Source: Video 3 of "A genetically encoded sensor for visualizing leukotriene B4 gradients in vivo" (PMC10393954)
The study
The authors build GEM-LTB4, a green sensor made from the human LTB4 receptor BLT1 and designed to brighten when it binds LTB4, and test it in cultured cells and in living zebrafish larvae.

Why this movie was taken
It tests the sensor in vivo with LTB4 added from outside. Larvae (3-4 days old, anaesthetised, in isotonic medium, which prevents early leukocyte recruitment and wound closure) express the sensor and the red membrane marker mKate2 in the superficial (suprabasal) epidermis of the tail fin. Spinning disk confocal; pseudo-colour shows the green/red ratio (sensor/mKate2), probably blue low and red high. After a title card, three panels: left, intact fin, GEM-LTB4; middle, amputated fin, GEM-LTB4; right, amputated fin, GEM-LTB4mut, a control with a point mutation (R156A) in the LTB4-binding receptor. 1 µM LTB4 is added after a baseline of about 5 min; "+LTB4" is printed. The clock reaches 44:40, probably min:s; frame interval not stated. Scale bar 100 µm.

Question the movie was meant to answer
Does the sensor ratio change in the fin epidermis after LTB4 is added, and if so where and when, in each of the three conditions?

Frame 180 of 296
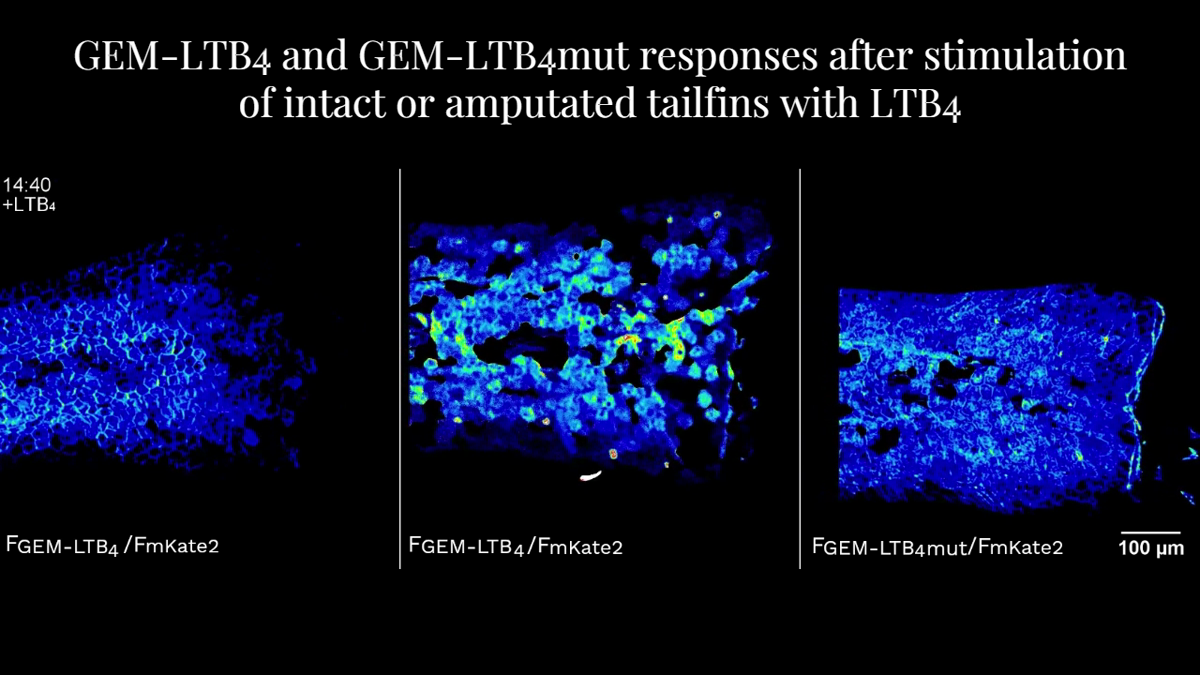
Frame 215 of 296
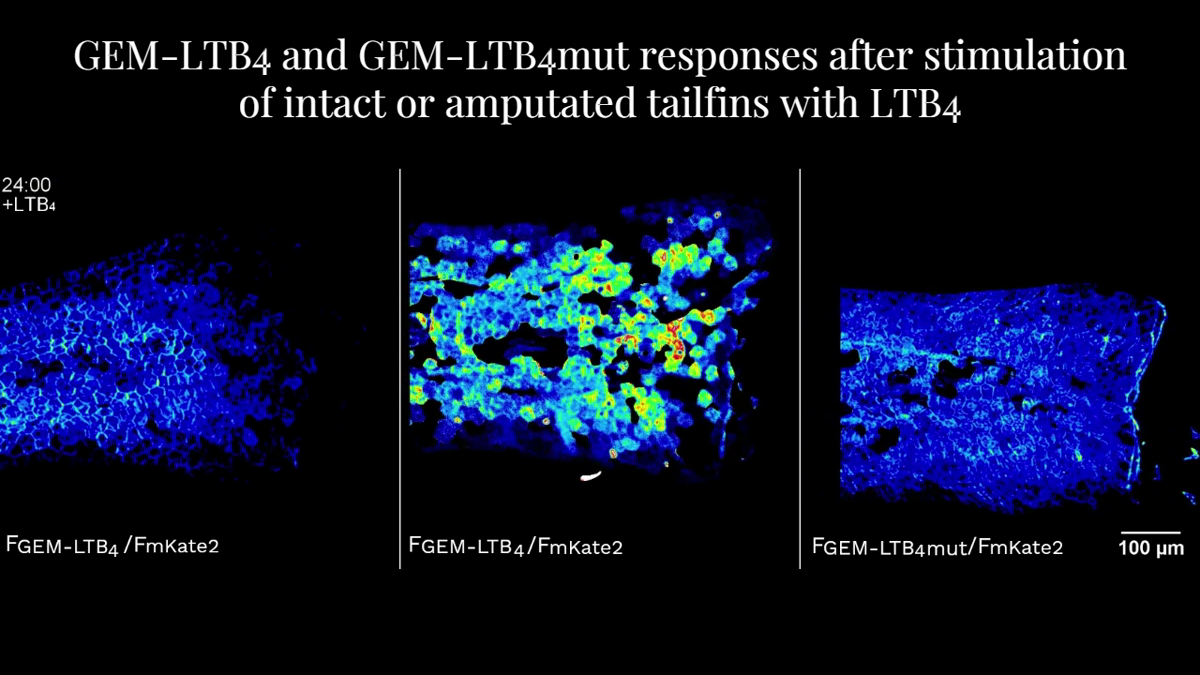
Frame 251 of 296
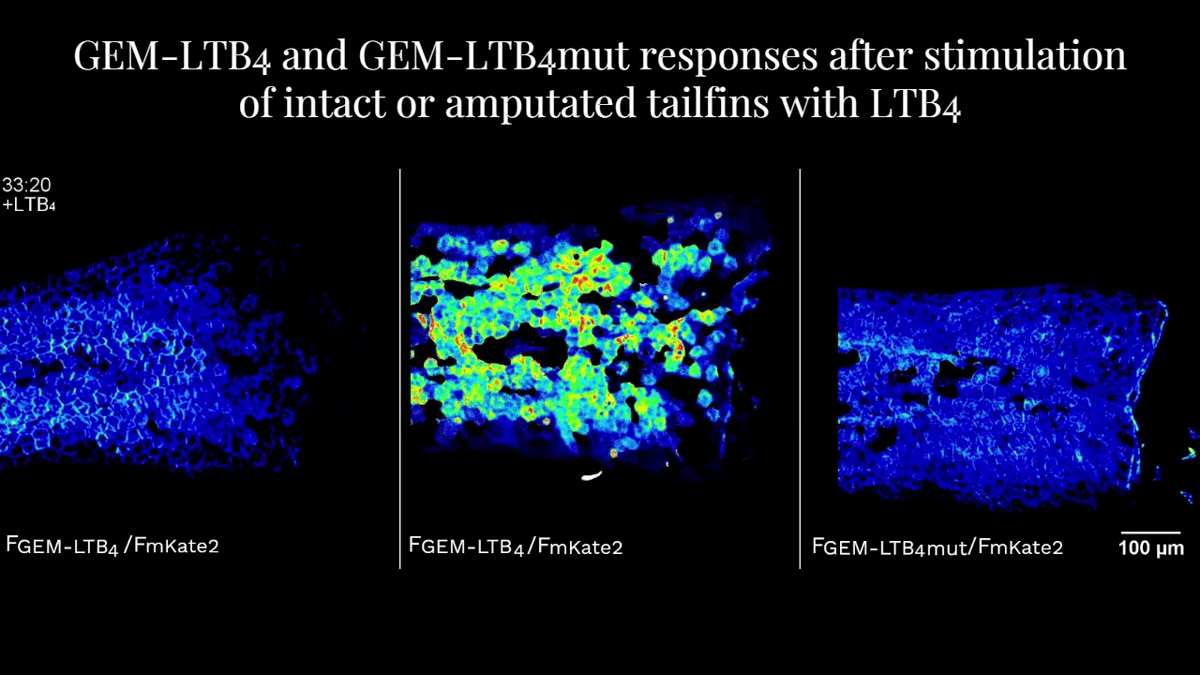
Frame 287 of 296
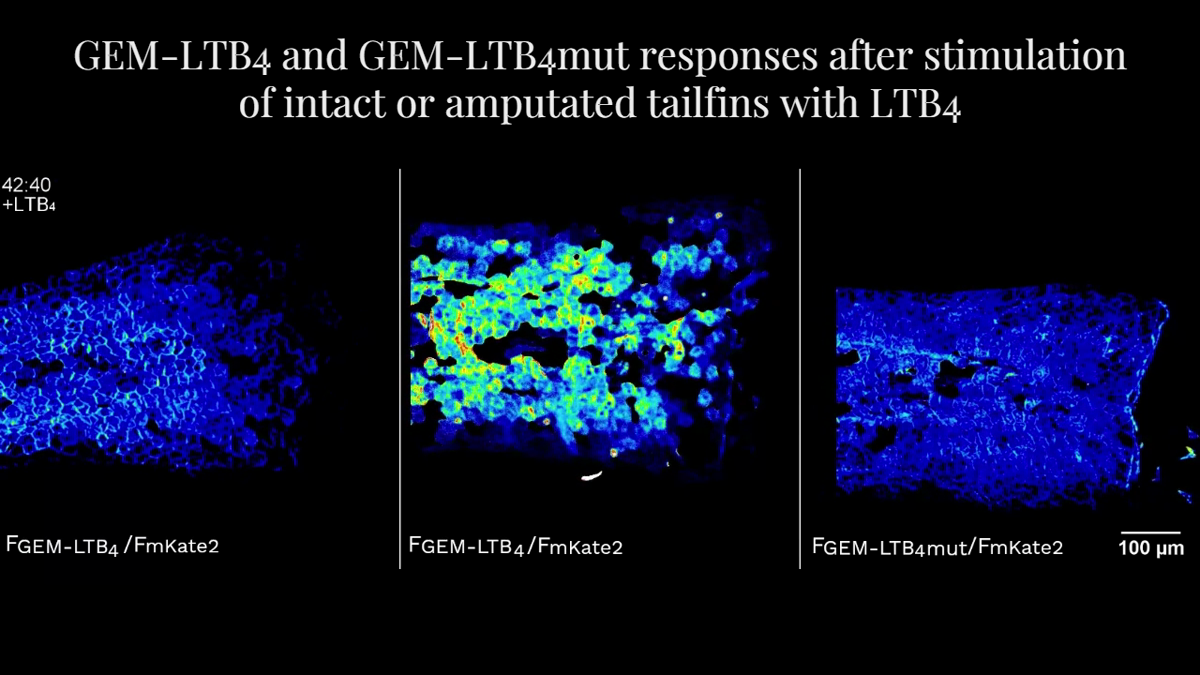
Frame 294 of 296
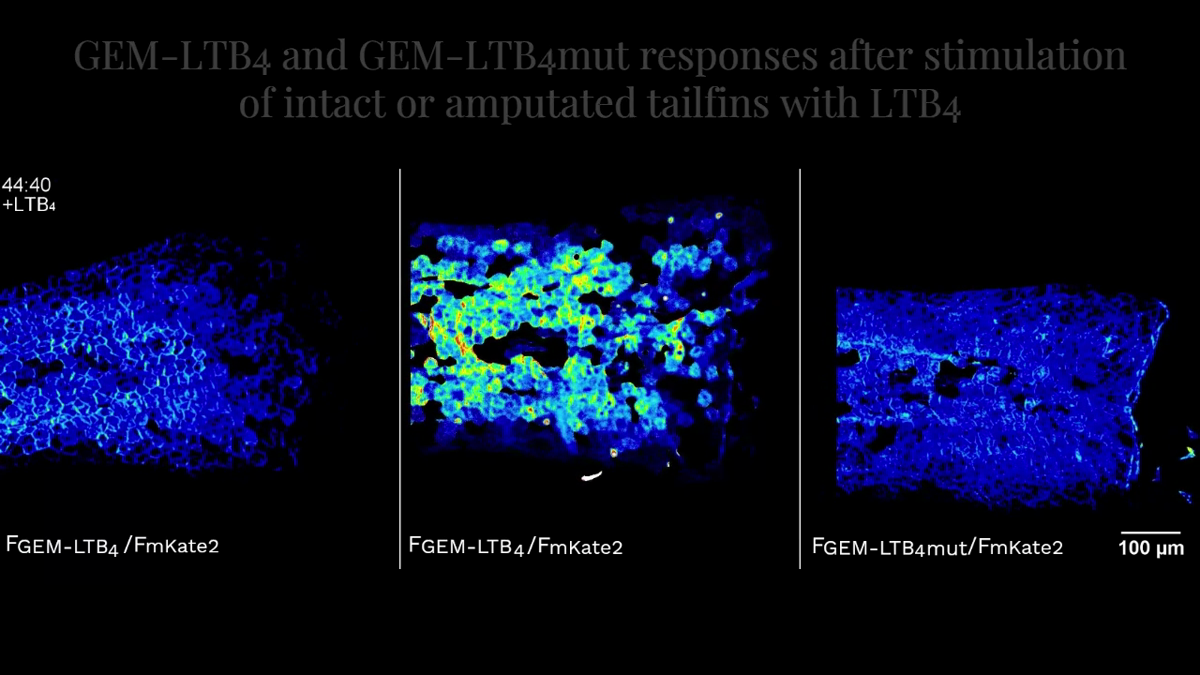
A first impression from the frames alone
Each region fades after its own peak while LTB4 is not visibly washed out, as if a timer starts in each cell on exposure. Seen: cells beside the cut peak at about 19-21 min and are near rest by 44:40, while the body side peaks at about 36 min and keeps about three quarters of its gain. Known: bleaching acts on a whole field together, and the mutant's slow decline shows only a modest general loss. Inference: this order fits either a passing pulse of LTB4 (resealing, breakdown) or a loss intrinsic to each cell, such as sensor internalisation and quenching. The two make different predictions: a cell-intrinsic loss should give similar decay curves once aligned to each cell's onset.

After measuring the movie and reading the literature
LTB4 signal fades first at the cut
After LTB4 is added to one cut zebrafish fin, the sensor brightens and then fades first beside the cut and later toward the body; the paper's Fig. 3d already plots a similar rise and fall, and this movie cannot tell a passing pulse of LTB4 from a loss of response inside each cell.

No test available here decides the cause. The onset-alignment test was run and is ambiguous; a second dose or fresh bath late in the record is missing.

What is seen is firm for one larva. When LTB4 is added to a cut fin, tissue beside the cut responds first and also fades first. By 28 min 60 of 60 patches near the cut were past their peak and 0 of 147 on the body side. Bands near the cut peak at about 17-21 min and keep 6-27% of their gain; body bands peak at about 35-37 min and keep 75-86%. The mutant fin shows no wave but loses about 23% of its ratio; correcting for that raises edge retention to about 38-43%. The retention contrast is partly one of time, since the body is recorded for only about 8 min after its peak.

The first reader reasoned that a loss intrinsic to each cell should give similar decay curves once aligned. Aligned to onset they differ: the fraction left after 20 min rises from 0.61 at the cut to 0.91 at the body, whatever colour scale is assumed. But the rise itself slows threefold with distance, and once rise time is allowed for the trend nearly vanishes: 0.15 overall, -0.06 in the distal fin. Aligned to peak, distal decay is the same everywhere, and the delay from rise to fall is nearly constant at 16-19 min. These results went against my earlier reading and keep a cell-intrinsic loss alive. Simplified model fits were a near-tie.

Evidence from outside the movie tips the balance to a passing pulse, about 60%. The authors report stable, reversible sensor signal for 45 min in cultured cells without internalisation. Fig. 3b shows a larva whose cut side stays hot at 30 and 45 min. Fig. 3d shows tissue beyond about 75 um falling at nearly a common time (by eye). Signal from endogenous release lasts tens of minutes in the basal layer, though the source may continue. None of this tests sensor stability in suprabasal cells of the fish. What would end the pulse is inference: LTB4 was added once to larvae in agarose and zebrafish have an LTB4-inactivating enzyme.

As data the finding is in the paper: Fig. 3d plots the rise and edge-first fall for three larvae, over a shorter distance, while the passages I read do not discuss the decline. What remains is an unexplained detail of a published plot.

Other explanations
1. Cell-intrinsic loss or desensitisation after exposure, about 22%. For: flat peak-aligned decay, near-constant delay in the distal fin, and disappearance of the distance effect once rise time is allowed for. Against: HEK stability and reversibility, Fig. 3b, Video 5b and Fig. 4d. Sensor stability in zebrafish suprabasal cells was not tested. Fits to seven distal bands: pulse rms 0.048, whole-sensor loss 0.051, response-only loss 0.086: effectively a tie for the first two; the whole-sensor fit needs about 4% boundary occupancy, hard to square with a near-doubling.
2. Bleaching or ratio drift as main cause, about 8%. For: mutant falls about 23% and correction at least doubles most edge retention values. Against: body patches rise (0 of 147 past peak at 28 min) while 60 of 60 edge patches are past theirs.
3. pH, swelling or damage near the cut, or other, about 10%. The paper shows acid lowers the signal; the mutant shows no matching wave, but it is one fish.
4. Drift, repeated frames, display: checked; order of peaks does not depend on the colour-scale inversion (any order-preserving scale keeps it, apart from averaging), decay fractions do.

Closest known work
PMC10393954 (opened): same experiment; Fig. 3d plots the rise and edge-first fall. Left as new: only the patch-level comparison over a longer distance and the aligned-curve analysis, which does not decide the cause.
PMC3708926 (opened, passages): zebrafish carry the LTB4-inactivating enzyme LTB4DH/PTGR1; its knockdown gives phenotypes attributed to excess LTB4. Same: LTB4 removal in larvae is plausible. Differs: no LTB4 imaging, no fin wound.
Searches 28-31, 35 and 36 returned no other live imaging of LTB4 decay in fin. PMC7372224 (not opened, abstract only): LTB4 and swarming at wounds.

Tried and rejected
My first claim, that onset-aligned curves reject a fixed timer, is withdrawn: rise time accounts for most of the distance effect. Bleaching as main cause: rejected by the mutant curve and by opposite trends at edge and body. First model fit (0.045 v 0.104 and 0.074) favoured the pulse, but one rival hit a parameter bound; the better-searched fit was a near-tie, so fit quality is not used. A check failed and was rerun as; a check failed and was rerun as a check. Video 4 was only viewed, not measured. In Video 5b the top-pixel measure also drifted upward in mutant and zileuton panels, a selection effect, so it is weak support.

